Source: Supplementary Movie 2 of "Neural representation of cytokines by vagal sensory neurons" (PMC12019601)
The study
The authors image calcium in vagal sensory neurons of living, isoflurane-anaesthetised mice, through a Miniscope lowered onto the exposed nodose ganglion, which holds cell bodies of sensory neurons innervating the viscera. They study how these neurons respond to cytokines, and whether gut inflammation affects their activity.

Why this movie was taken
It compares baseline recordings, with no cytokine applied. Left panel, labelled Control: a mouse on normal drinking water. Right panel, labelled DSS-Colitis: a male mouse given 4% dextran sulfate sodium in its water to induce colitis, at peak disease (day 7). The mice are VGLUT2-GCaMP6f: glutamatergic neurons express the calcium indicator GCaMP6f, brighter when calcium rises. The greyscale image is a DFF-filtered signal (fluorescence change relative to baseline), not raw fluorescence; the paper's example videos were motion-corrected, denoised and brightness-adjusted. Recorded at 20 frames per second, shown at 7.5x speed. No clock or scale bar is printed.

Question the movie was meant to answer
What does spontaneous calcium activity look like in nodose ganglion neurons of control and DSS-colitis mice, and does it differ between them?

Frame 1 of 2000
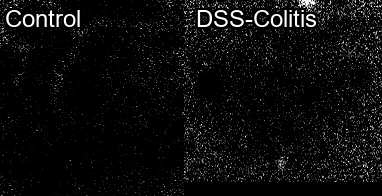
The nodose ganglion houses the cell bodies of vagal sensory neurons, each sending one axon branch to a visceral organ such as gut, lung or heart and another to the brainstem. Stretch, nutrients, hormones or inflammatory mediators depolarise the peripheral endings, and spikes travel to the brainstem past the soma. When spikes invade the soma, voltage-gated calcium channels open, and GCaMP6f brightens within tens to hundreds of milliseconds, then fades as calcium is cleared. These somata receive few if any synapses, so ongoing activity mostly reflects organ input or intrinsic excitability, here under isoflurane, which dampens firing. The comparison asks whether a colon inflamed by DSS, with its damaged epithelium and immune mediators, changes that baseline without added cytokine.

At this moment most neurons in both ganglia are near their own baseline calcium, and because the signal is relative change, quiet neurons are simply invisible. In the colitis ganglion, one soma-sized patch at the field's edge is strongly raised and a smaller one near the opposite edge weakly so, probably one or two active neurons. The control shows only faint clusters. The denser speckle in the colitis field is pixel noise, not firing, and one frame cannot establish a difference between the animals.

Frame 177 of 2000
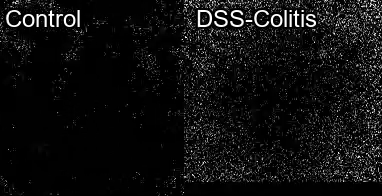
Individual vagal neurons in both ganglia show brief, asynchronous calcium rises, while most neurons stay near baseline. In the colitis ganglion, the two somata raised at the start fade within about a second, as expected when spiking stops and pumps and exchangers clear calcium, and the edge cell then re-brightens at least twice. The strongest new event there is a soma on the lower flank, which rises, dips and rises higher over about two and a half seconds before returning to baseline, as two closely spaced spike bursts would produce. Weaker, shorter rises follow higher on the same side and near the top. In the control, a mid-field soma brightens, fades, brightens again in the same place and then falls silent. Recurrence at one site argues for real neurons firing in bursts, perhaps driven by visceral input, although organ identity and breathing or gut rhythm cannot be read here.

A dark, soma-sized disc in the colitis ganglion fills in, more likely a shift of its reference level than a neuron recovering from low calcium. The broad rise in colitis speckle lacks cell outlines, so it is probably noise or drift rather than recruitment. Colitis shows more active sites so far, but on a much noisier background.

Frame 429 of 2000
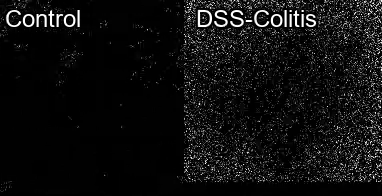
Vagal neurons in the colitis ganglion continue to fire sparsely. Midway through the interval, the lower-flank soma that fired earlier rises again, stays well above the speckle for about two and a half seconds and then returns to baseline. That is what a further spike burst would produce: calcium enters the soma through voltage-gated channels, then is pumped out or buffered once firing stops. A weaker patch near the opposite edge is raised at the same moment, the upper-edge cell brightens just before, and a faint patch appears later near the top. Coincident cells do not establish shared input, and the fainter signals are uncertain.

In the control, a diffuse cluster brightens modestly for a second or two and fades, perhaps a weakly active or out-of-focus neuron. As it fades, the mid-field soma seen earlier returns weakly and only for about half a second, consistent with very few spikes. Both ganglia end near baseline. Each now contains a neuron that has fired more than once, but repeated transients in single cells cannot show that inflammation raised excitability, and the panels' unequal noise affects which weak events are detectable.

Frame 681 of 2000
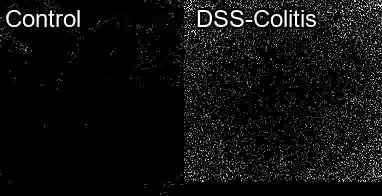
Vagal neurons in both ganglia fire again at sites already seen, more of them in the colitis ganglion. In the control, the diffuse cluster brightens faintly, drops back near baseline, then rises more clearly in the same place before fading. Repeated calcium entry at one site suggests separate spike bursts of different length or rate, perhaps as visceral input waxes and wanes, though intrinsic bursting would look similar. Its neighbours stay mostly quiet, which argues against a ganglion-wide drive.

In the colitis ganglion, the upper-edge cell is raised early and again late, and a compact cell near the top brightens in two steps over about three and a half seconds before fading. These are probably different neurons firing independently. A small dark disc near the side edge deepens over about five seconds, then the same spot lights up for about two. An earlier protocol for this preparation computes fluorescence change against a reference taken from five-second segments (PMC10790314); if that was done here, a coming burst would darken its own site beforehand. Dark discs therefore need not be neurons with low calcium, and long bursts may fade on screen before the cell has emptied. Both ganglia end near baseline, with sparse, asynchronous activity.

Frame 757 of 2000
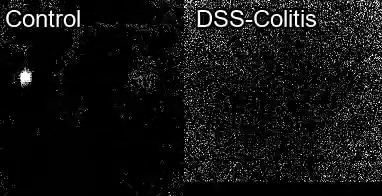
A single vagal neuron in the control ganglion is now strongly active: its soma was indistinguishable from baseline at the last sampled moment and is now the brightest signal in either ganglion. So abrupt a rise, confined to one compact cell, fits a high-rate spike burst loading the soma with calcium faster than pumps and exchangers can remove it. Its neighbours remain dark, so movement or a ganglion-wide drive is unlikely. A broad, weak patch across the same ganglion rises, drops and is raised again now, possibly an out-of-focus neuron or residual drift.

In the colitis ganglion, a small patch at the upper edge brightens early, stays raised for a while, then weakens and disappears, consistent with a brief burst followed by calcium clearance. It lies near earlier upper-edge events and may be the same neuron firing again. Strong spontaneous bursts therefore do not require inflammation, and single cells still cannot establish a group difference.

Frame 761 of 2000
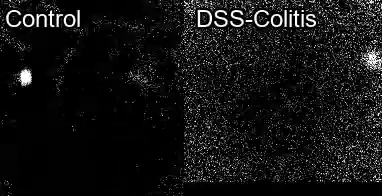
A vagal neuron at the side edge of the colitis ganglion has just begun to fire. Its soma was lost in the speckle at the last view, was strongly raised two frames later and is still raised now. A rise that steep, held rather than flickering, fits a burst of spikes opening voltage-gated calcium channels and loading the soma faster than pumps and exchangers can empty it. The surrounding tissue does not brighten with it, so a movement artefact or ganglion-wide drive is unlikely. Its blurred outline, compared with the compact active soma in the control, probably means it lies slightly out of focus or deeper in the ganglion.

The control neuron stays strongly lit with little change, so its firing is either continuing or too recent for calcium to have cleared. The two bursts overlap only by coincidence, since they occur in different animals. Each ganglion now shows one clearly active neuron, which gives no evidence of higher baseline activity in colitis.

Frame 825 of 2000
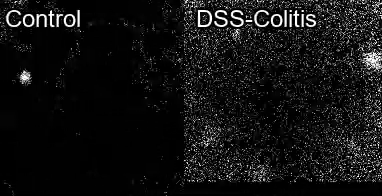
Both strongly loaded neurons pass their peak and begin to fade. The control soma rose abruptly but dims only gradually and is still lit. Even if every recorded frame is shown, this fade has lasted about three seconds, slower than GCaMP6f usually decays after a few spikes. Firing is therefore probably tapering off, or a heavy calcium load is emptying slowly through pumps, exchangers and mitochondria; a moving reference level could also shape the fade. The colitis edge neuron brightens for about another second, then loses roughly a fifth of its signal by the end. It lags the control cell slightly but follows the same course, so its spiking was a burst rather than a held, tonic discharge.

Fainter patches also appear in the colitis ganglion. One near the lower edge persists across successive views, and weaker ones are now raised near the top and on both lower flanks. One of these flank patches lies on the soma that burst twice earlier, which supports real firing there. The control's broad weak patch has faded. More sites are therefore active in colitis at this moment, without establishing an effect of inflammation.

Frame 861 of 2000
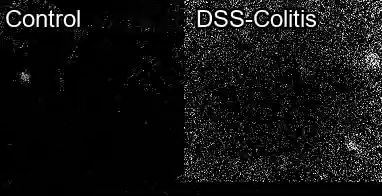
The signal is now falling in both of the strongly loaded neurons, while activity in the colitis ganglion passes to other cells. The control soma keeps dimming smoothly without re-brightening, which fits clearance after firing has slowed or stopped. The colitis edge neuron weakens over a similar time, as expected for one prolonged burst that has ended.

Three of the fainter colitis sites now look like real neurons. The lower-edge cell sharpens into a soma-sized patch, holds, then fades into the speckle. As it fades, the cell on the lower flank near the edge neuron rises and stays raised. The opposite flank's patch lasts less than a second, but it sits where a soma has fired before, so it was probably a very short burst. Small patches near the top and upper edge also brighten briefly.

These staggered rises suggest separate afferents with their own inputs rather than a common drive. Over this stretch colitis shows more active somata, but one short interval from one animal per group cannot attribute that to inflammation.

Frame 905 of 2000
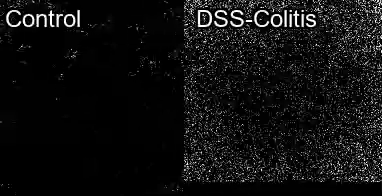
Both ganglia return to rest as the neurons that had been active fade to baseline. The control soma dims in small steps and is lost by the end, with no second rise. Its whole transient, from abrupt onset to baseline, lasted about seven seconds or longer, depending on whether recorded frames were skipped. That is far beyond GCaMP6f's own decay after a few spikes, so the soma probably carried a heavy calcium load that pumps, exchangers and mitochondria emptied slowly, perhaps with firing that tapered off. If the reference level follows sustained signals, the visible fade may even have ended before the cell was empty.

In the colitis ganglion, the edge neuron follows a similar course, weakening until it merges with the speckle. The lower-flank cell near it loses its compact shape sooner and is hard to separate from noise thereafter, which suggests a briefer or weaker burst.

No clear new soma replaces them, so the earlier cluster of active colitis cells was transient rather than a sustained rise in activity. The strongest burst in each animal looks broadly alike in time course, giving no sign here that inflammation prolongs it, though true clearance rates cannot be read from a relative signal.

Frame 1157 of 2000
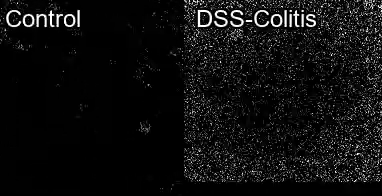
Spontaneous firing resumes in both ganglia after a quiet stretch. In the control, one vagal neuron on the lower flank rises modestly for about two and a half seconds, drops to near baseline, flickers, and is now raised again in the same compact place. This waxing and waning over more than four seconds fits repeated weak spike bursts. Fluctuating visceral input or intrinsic bursting could drive it. A very faint mid-field patch also appears now, but only at the end, so it may be noise.

In the colitis ganglion, the main event is at the upper edge, where a patch that has been active before stays raised for about five seconds, with several peaks, before fading. The other recurrent upper-edge cell brightens three times over the same stretch, on its own schedule, and a weaker site slightly deeper in the tissue flickers. The patches do not rise and fall together, which argues against shared movement and favours separate neurons lying partly outside the view, although edge noise is strong there. The large edge neuron shows no second burst. The larger signals are therefore in the colitis ganglion here, while the most isolated compact cell is in the control.

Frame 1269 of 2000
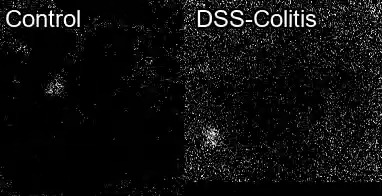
A new vagal neuron loads with calcium in the control ganglion and a familiar one reloads in colitis, while the control lower-flank cell has gone quiet. That cell empties early, flickers faintly and is then lost, which fits short, weak bursts with little calcium to clear.

A different control neuron, further up on the opposite flank, goes from baseline to its peak in about a second or less and is already slightly weaker now. In the colitis ganglion, the lower-flank soma that has fired several times before rises over nearly the same moments: most of its climb takes about half a second, and it then fills a little further over the next second. Both onsets fit a compact spike burst, with firing probably continuing slightly longer in the colitis cell. Because the two cells are in different animals, their near coincidence is chance. The colitis soma's place was dim shortly before, as happens when the reference level already includes a coming burst, so a low-calcium cell need not be invoked. Small patches near the top also brightened briefly.

Baseline firing stays sparse, with one clear cell per animal and similar onset speeds, giving no visible colitis excess.

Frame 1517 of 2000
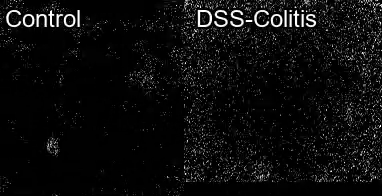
Neurons along the upper edge of the colitis ganglion dominate this stretch, after the two previously loaded cells fade. The control's upper-flank soma holds a reduced level for about three seconds, then drops abruptly to baseline, so low-rate firing probably continued and then stopped. The colitis lower-flank soma falls into the speckle within about two seconds, then rises again to roughly half its earlier height and fades, a weaker second burst; a still fainter haze returns there later.

Near the upper corner of the colitis ganglion, a compact soma that had been silent becomes strongly raised over about half a second and remains so for about four seconds before fading, as a prolonged spike burst would produce. A second upper-edge site, active earlier, fires twice, once alongside the corner cell and again for about two and a half seconds, and the other recurrent edge cell brightens between and during these bursts. Their different timing suggests separate neurons rather than one shared drive.

Meanwhile the control shows only weak haze, until a compact neuron on the lower flank, below the faded cell, has just risen from baseline; a weak patch also appears at the colitis lower edge. Colitis is clearly more active over this interval, partly at a noisy margin, but one animal cannot tie this to inflammation.

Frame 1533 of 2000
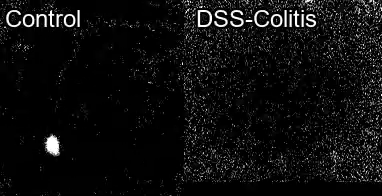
The control lower-flank neuron is firing a strong burst, and its soma loads with calcium much faster than it can be cleared. It goes from faintly raised to bright within about three frames, at least 0.15 s, then climbs more slowly until the whole cell body is uniformly bright by the end, at least 0.8 s in. This steep start followed by steady filling fits a spike train that keeps opening voltage-gated calcium channels, each spike adding to calcium left by the last. The display is saturated, so the apparent levelling-off does not show that firing has slowed. Visceral input or intrinsic bursting could drive it, and neighbours do not join in, which argues against movement or a shared drive.

A faint control patch appears once at the place of the early mid-field soma and nearly vanishes, at most a spike or two. The colitis lower-edge patch is lost within about half a second; it lies where a soma fired earlier, so a very short burst is as likely as noise. No colitis neuron matches the control burst, again showing that strong spontaneous activity does not need inflammation.

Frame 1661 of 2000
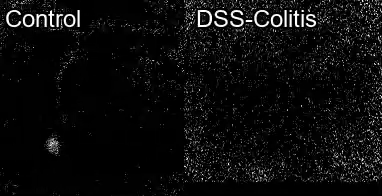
The control lower-flank neuron has stopped adding calcium faster than it removes it, and its signal is now falling. It stays at the display ceiling for about three seconds or more, then dims progressively over a similar time and is still raised at the end. Because saturation hides the peak, and the reference level may follow a long burst, the visible fade does not measure clearance exactly. A prolonged spike train that then stopped or tapered, leaving a heavy load for pumps, exchangers and mitochondria, would explain this course, which resembles the earlier strong control burst.

In the colitis ganglion, a lower-flank neuron rises from a diffuse patch, sharpens and brightens over about three seconds or more, then falls back into the speckle in about two. That slower build-up suggests weak, continuing firing, probably with a smaller calcium load. A faint patch now appears at the lower edge, where a cell has fired before. Each ganglion again has one clear active neuron, so no colitis excess emerges.

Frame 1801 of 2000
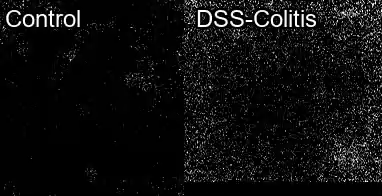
The control's lower-flank neuron fades to baseline, and weaker activity moves to other cells. It is only faintly raised about a second into the interval and then lost, so its whole transient lasted about nine seconds or more, as expected for a long burst leaving a heavy calcium load. On the opposite flank, higher up, the control's diffuse patch rises, sinks, and rises again to a similar level about two seconds later, and still lingers faintly. This is probably a slightly out-of-focus neuron firing two short bursts, at a site that has been active several times before. A small patch near the lower edge has only just appeared.

In the colitis ganglion, the recurrent upper-edge patch brightens, fades, then brightens again at nearly the same place about three seconds later, which suggests one neuron firing in separate bursts. The lower-edge patch is gone within half a second, but returns just as briefly later, so it is probably a weakly firing cell. Now a broad lower-flank patch has risen out of the speckle, where two neurons have fired before, probably a blurred soma loading or two neighbours overlapping. Activity is still staggered and brief, with no ganglion-wide recruitment in colitis.

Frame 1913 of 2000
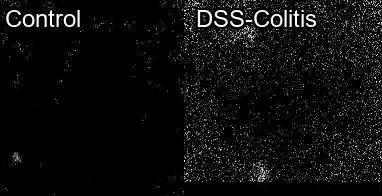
A colitis neuron at the lower edge fires at least twice. Its soma rises from baseline to clearly bright, drops into the speckle, then brightens again in the same place about four seconds or more after the first rise. Calcium thus largely clears between two bursts, as intermittent visceral input or intrinsic bursting would produce. The earlier lower-edge flickers were probably this cell firing more weakly.

The broad lower-flank patch brightens a little further for about half a second, then sinks into the haze within about a second, so it was a short burst. At the upper edge, a patch at a site not clearly active before rises and stays raised for about three seconds before vanishing; it is cut by the field margin but is one of the stronger colitis signals here. A more compact patch deeper in the tissue is raised now.

In the control, the upper-flank patch fades and flickers weakly, probably the blurred neuron firing little. A compact lower-flank soma then goes from baseline to its peak in about a second and has already lost about a third of its signal, as a short burst would. Colitis shows more active sites over this interval, but firing remains staggered and unsynchronised in both ganglia.

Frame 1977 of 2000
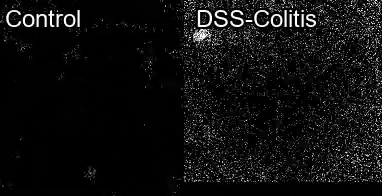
The colitis lower-edge neuron completes its second burst and clears its calcium, then a different cell fires strongly. The lower-edge soma brightens further, holds for about a second or more, and sinks almost into the speckle over a similar time, so spiking continued briefly before removal won. The upper-edge patch fades at once, and a weak, small one nearby rises and disappears. A compact soma at the upper corner then goes from indistinguishable to the brightest signal in either ganglion within about half a second or more, as a dense spike burst would produce. Its neighbours do not join in, arguing against movement or a shared drive.

The control lower-flank soma largely empties by the next view, suggesting a short burst. The blurred upper-flank patch rises again and then weakens, supporting repeated weak firing there, and a faint patch near the lower edge has just appeared. Colitis has the stronger events here, but with the control's earlier large bursts, this movie alone shows no consistent effect of inflammation.

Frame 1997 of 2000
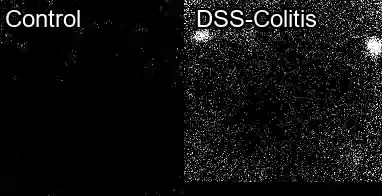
A second vagal neuron in the colitis ganglion begins a strong burst while the upper-corner cell still holds a high calcium load. The new soma, at the opposite side edge, is barely raised at first, then goes from a faint haze to the brightest signal in the field within about a third of a second or more. That acceleration fits a spike train adding calcium faster than it can be removed. The corner soma dims only slightly, so firing is tapering or clearance has just begun. The two rises are staggered, so although both cells are now loaded, shared visceral input is possible but not shown.

The colitis lower-edge neuron rises weakly again, then fades, probably a small third burst, and a lower-flank haze stays close to noise. In the control, the faint lower-edge soma empties and no clear cell replaces it. The movie thus nears its end with colitis more active, but strong bursts occurred in both animals, so this momentary contrast cannot establish that inflammation raises baseline firing.

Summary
Vagal sensory neurons relay organ signals to the brainstem, and spikes invading their nodose somata admit calcium, which GCaMP6f reports. In both ganglia firing was sparse and unsynchronised: usually one or a few somata were raised at a time while most cells stayed near baseline. If every recorded frame is shown, the movie spans about 100 s.

At frame 1 (0 s) one colitis edge soma was strongly raised, and a colitis lower-flank soma burst by frame 73 (about 4 s). By frame 757 (38 s) a control neuron had loaded abruptly, and a colitis edge neuron followed within frames. Both faded by frame 905 (45 s). A colitis upper-edge site stayed active around frames 985–1085 (49–54 s), and several upper-edge cells fired between frames 1349 and 1505 (67–75 s). Another control neuron burst from frame 1517 (76 s) and was gone by about frame 1697 (85 s). A colitis lower-edge neuron fired repeatedly from about frame 1821 (91 s), and two other colitis somata were strongly loaded at frame 1997 (100 s).

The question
The movie answers partly. It shows clearly what spontaneous activity looks like: brief or several-second calcium rises in scattered single neurons, some of which fire again. In this pair, colitis has more visible events: under one brightness criterion about twelve active sites against five in control, or eight against four away from the field margins. The two largest control bursts (frames 757 and 1533) are as strong as any in colitis. The excess cannot be read as an effect of inflammation. The colitis panel is about five times noisier, the two signals may be scaled differently, several sites lie on the noisy edge, both mice are anaesthetised, and there is one animal per condition. Event counts in matched recordings from many mice are needed.

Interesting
1. Some somata stayed visibly loaded for about seven to nine seconds or more (frames 753–897 and 1517–1697), longer than GCaMP6f decay after a few spikes. Prolonged firing or slow calcium removal could explain this. I am confident of the visible duration, not the cause, because dark discs appeared where cells later lit up, as a moving reference level would produce; an earlier protocol for this preparation uses five-second segments (PMC10790314). Raw fluorescence with simultaneous spike recording, or blocking mitochondrial uptake in isolated neurons, would help.

2. Single neurons fired again after seconds, notably the colitis lower-flank cell (near frames 73, 330, 829 and 1265) and lower-edge cell (near frames 840, 1837 and 1925). Organ rhythms or intrinsic bursting could pace them. Recurrence is fairly sure, but rhythmicity is not. Record breathing, heartbeat and gut pressure together, then cut the peripheral vagus.

3. Onsets differed: some somata loaded within a fraction of a second (control, frames 753–757 and 1517–1525), while a colitis lower-flank cell built up over more than three seconds (frames 1529–1601). This could mark different afferent types or just burst intensity. Confidence is low. Gut distension, nutrient tests and retrograde labelling, followed by transcript typing of the same cells, would help.

